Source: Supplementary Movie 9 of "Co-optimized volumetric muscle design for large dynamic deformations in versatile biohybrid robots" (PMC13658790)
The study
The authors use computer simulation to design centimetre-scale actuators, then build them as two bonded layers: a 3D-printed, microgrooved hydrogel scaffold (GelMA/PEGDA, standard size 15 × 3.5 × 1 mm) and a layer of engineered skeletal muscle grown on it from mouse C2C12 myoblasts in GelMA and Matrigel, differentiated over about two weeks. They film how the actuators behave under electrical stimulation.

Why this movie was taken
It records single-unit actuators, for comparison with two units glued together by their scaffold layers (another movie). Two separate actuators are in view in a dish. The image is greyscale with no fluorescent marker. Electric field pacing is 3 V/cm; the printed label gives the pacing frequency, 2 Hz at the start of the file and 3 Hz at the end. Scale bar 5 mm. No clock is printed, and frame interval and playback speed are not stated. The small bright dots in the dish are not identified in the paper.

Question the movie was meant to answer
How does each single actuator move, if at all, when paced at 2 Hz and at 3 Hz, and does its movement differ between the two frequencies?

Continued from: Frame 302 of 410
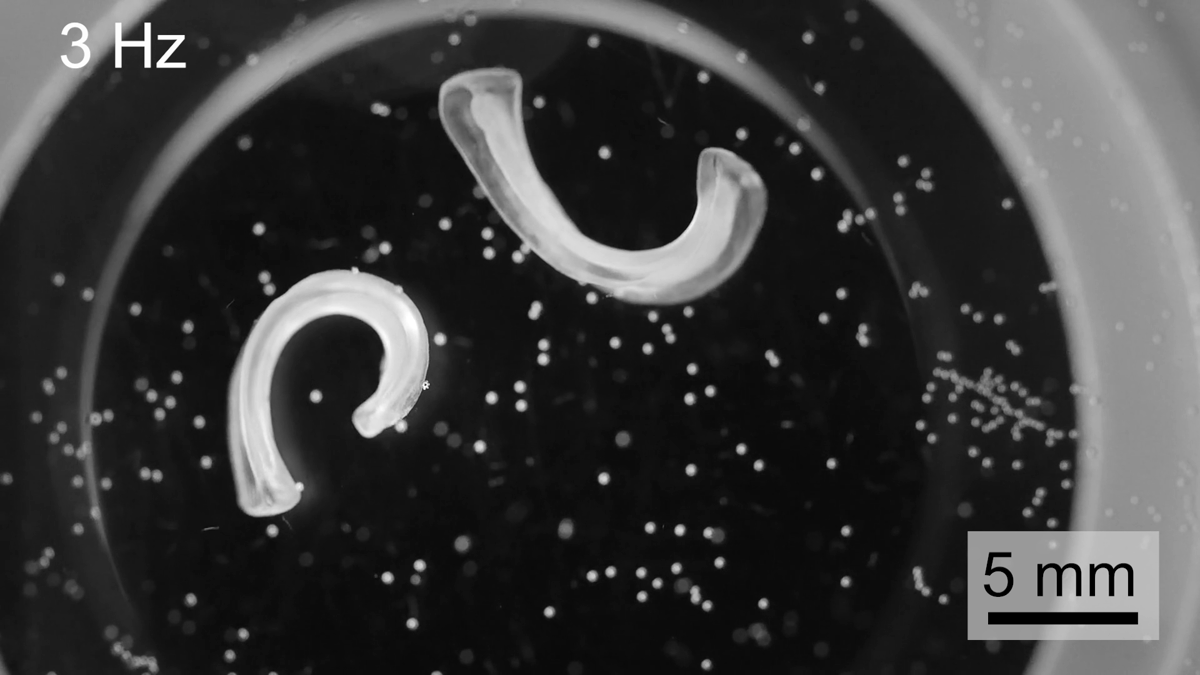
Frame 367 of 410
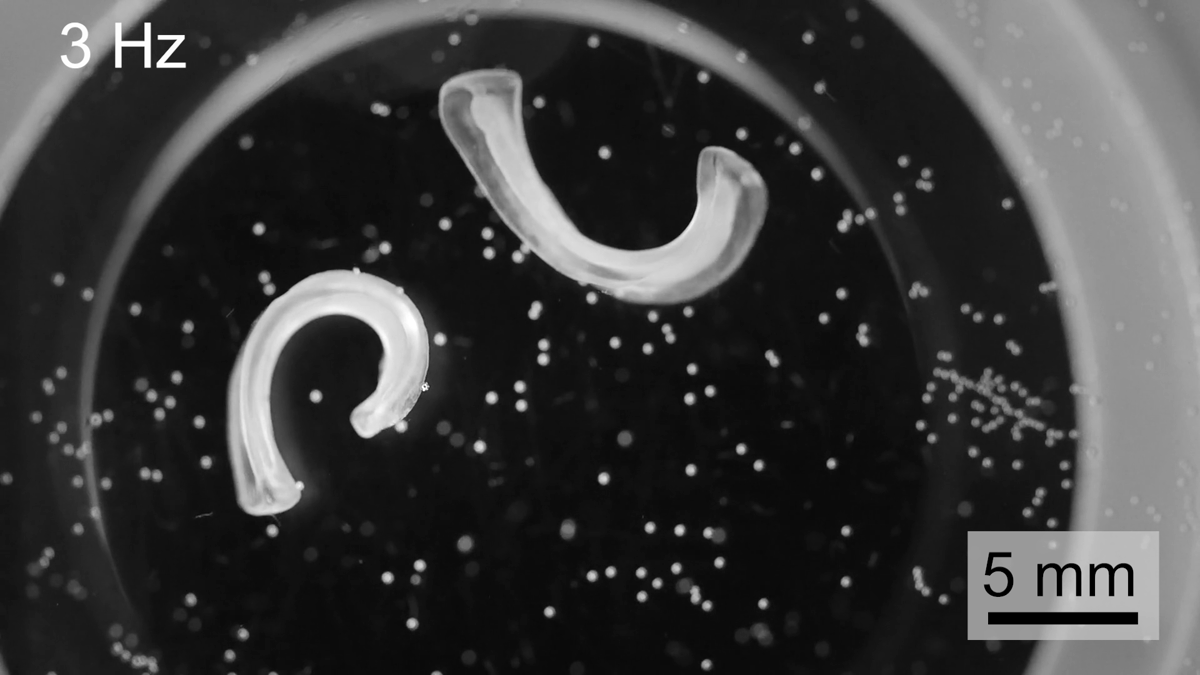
The hook's muscle keeps strictly to every second 3 Hz pulse. It flexes near frames 317, 333, 350 and 367 and holds its resting curl through the pulses near 308, 325, 342 and 358, whereas the U flexes on all eight. At the last miss, the U is flexed at frames 358 to 360, opening by 361 and resting from about 363 to 365, with the hook still; both are then flexed at 367.

Such stable 2:1 capture over several seconds fits myotubes whose excitation or calcium release needs more than a third of a second to recover. Two observations complicate that reading. The hook now has about two-thirds of a second between its own contractions, longer than at 2 Hz, yet each stroke is smaller, about 0.35 mm at the tip against 0.42 to 0.46 mm, and briefer. Missed pulses may leave some myotubes refractory, or each effective pulse may recruit fewer of them. Alternately effective pulses near threshold are another possibility.

In matching flexed states, both arches keep their frame 302 places against the settled dots, with no visible net travel.

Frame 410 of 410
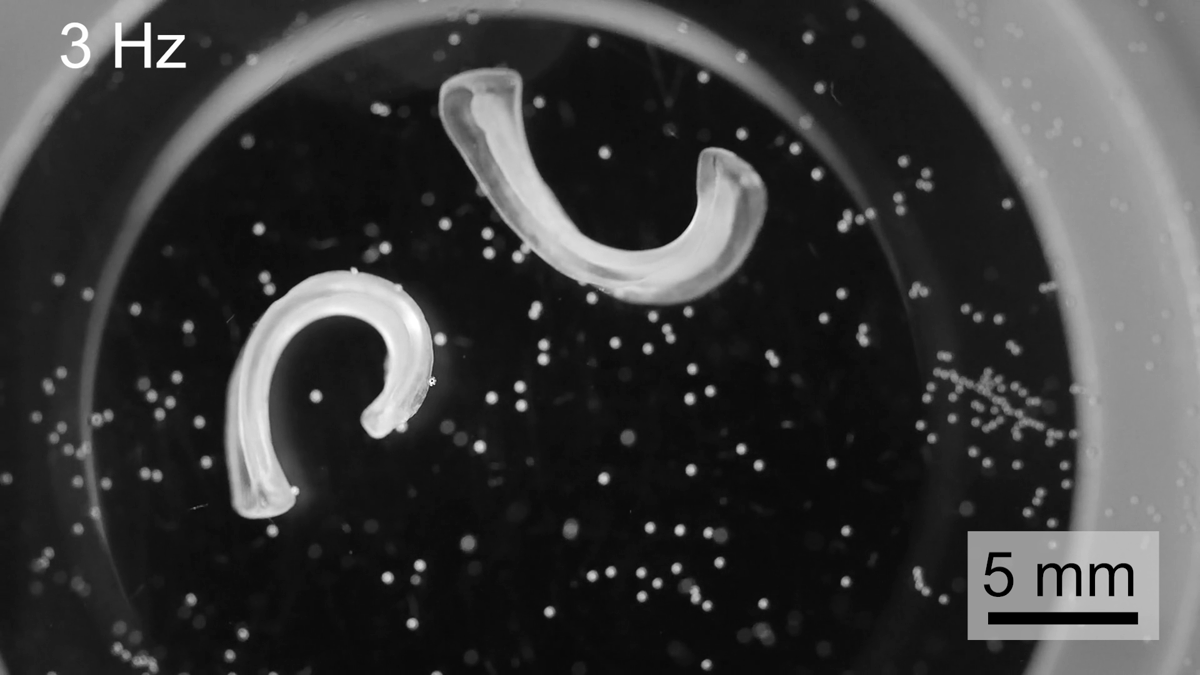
The hook's muscle ends the movie as it has run throughout this recording, twitching at about 1.5 Hz under 3 Hz pacing. It flexes near frames 384 and 401 and stays at its resting curl through the U's twitches near frames 376, 393 and 409. Both strips are flexed at frame 401 and nearly back at rest by 404. The U flexes again at 409 to 410 while the hook does not move.

A stroke of about 0.35 mm, as large as the earlier ones at 3 Hz, followed by no visible movement suggests that excitation or calcium release fails across most of the strip, rather than the sarcomeres weakening. Slow recovery remains a guess.

At 399 the hook's tip has begun flexing while the U has scarcely moved, the same lead seen in its other 3 Hz twitches. It may mean that the hook's myotubes respond to an earlier part of the pulse than the U's.

The settled dots show no visible net travel. Both actuators therefore bend in place at either frequency: at 3 Hz the U keeps pace, whereas the hook drops every second twitch.

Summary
Each actuator is a skeletal muscle strip bonded to an elastic scaffold. In such muscle, a field pulse depolarises the myotubes, released calcium drives sarcomere shortening, and calcium re-uptake lets the gel recoil. Both bodies are curled even at rest, probably from cell compaction and passive tension.

At 2 Hz (frames 48 to 227), both flex together every 12.5 frames, or 0.5 s if playback is real time at 25 frames per second. The hook flexes 15 times (the first partly cut off) and misses none. Its tip swings 0.4 to 0.46 mm, its longer limb and the U's ends about 0.3 mm. The hook alternates long and short twitches; the U does not. The alternation fades by about frames 208 to 227.

At 3 Hz (frames 229 to 410), the U flexes 22 times, every 8.3 frames. The hook flexes only 11 times, every 16.7 frames.

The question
Each actuator bends in place: the muscle twitches, the ends close and reopen, and the arch stays within a few hundredths of a millimetre against settled dots (compare 166 and 229). Neither shows visible net travel at either frequency.

The frequency does change the movement. At 2 Hz both answer every pulse (121 flexed, 166 at rest). At 3 Hz the U answers every pulse, its longer arm with nearly unchanged swing, its shorter arm with about a quarter less because it rests further inward. The hook answers alternate pulses, about 1.5 Hz, with its tip stroke down by about a fifth and its limb stroke by about a third (at 410 the U is flexed and the hook is not).

The movie answers this clearly for bending, and for travel over these few seconds. Very slow drift is not excluded.

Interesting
1. The hook goes from alternating twitches at 2 Hz to 2:1 capture at 3 Hz. Limb flexion lasts about 6.3 frames in long twitches and 4.3 to 4.9 in short ones (compare 125 with 137). Incomplete recovery of excitation or calcium release could explain both. The patterns are certain, the cause is a guess: the alternation fades, and at 3 Hz the hook's strokes are smaller despite longer gaps between its contractions. A field near threshold, or pulses of alternating polarity, is also possible. Changing field strength and polarity while imaging calcium would separate these.

2. Twitches are briefer at 3 Hz in both strips: about 3.5 frames at the hook's tip, against 4.1 to 5.5, and 3.1 against 3.5 in the U's longer arm. The hook also starts up to a frame before the U at 3 Hz, but not at 2 Hz. Faster relaxation, less calcium release or a different pulse width could contribute. I am fairly sure of the differences, not the cause. Recording force with pulse width fixed would test it.

3. At 2 Hz the hook's longer limb recoils 1.2 to 1.6 frames after its tip in fully long twitches, but only 0.3 to 0.6 in short ones. Passive drag and stiffness do not change between pulses, so prolonged contraction in the limb is more likely. Mapping calcium along the strip would test this.

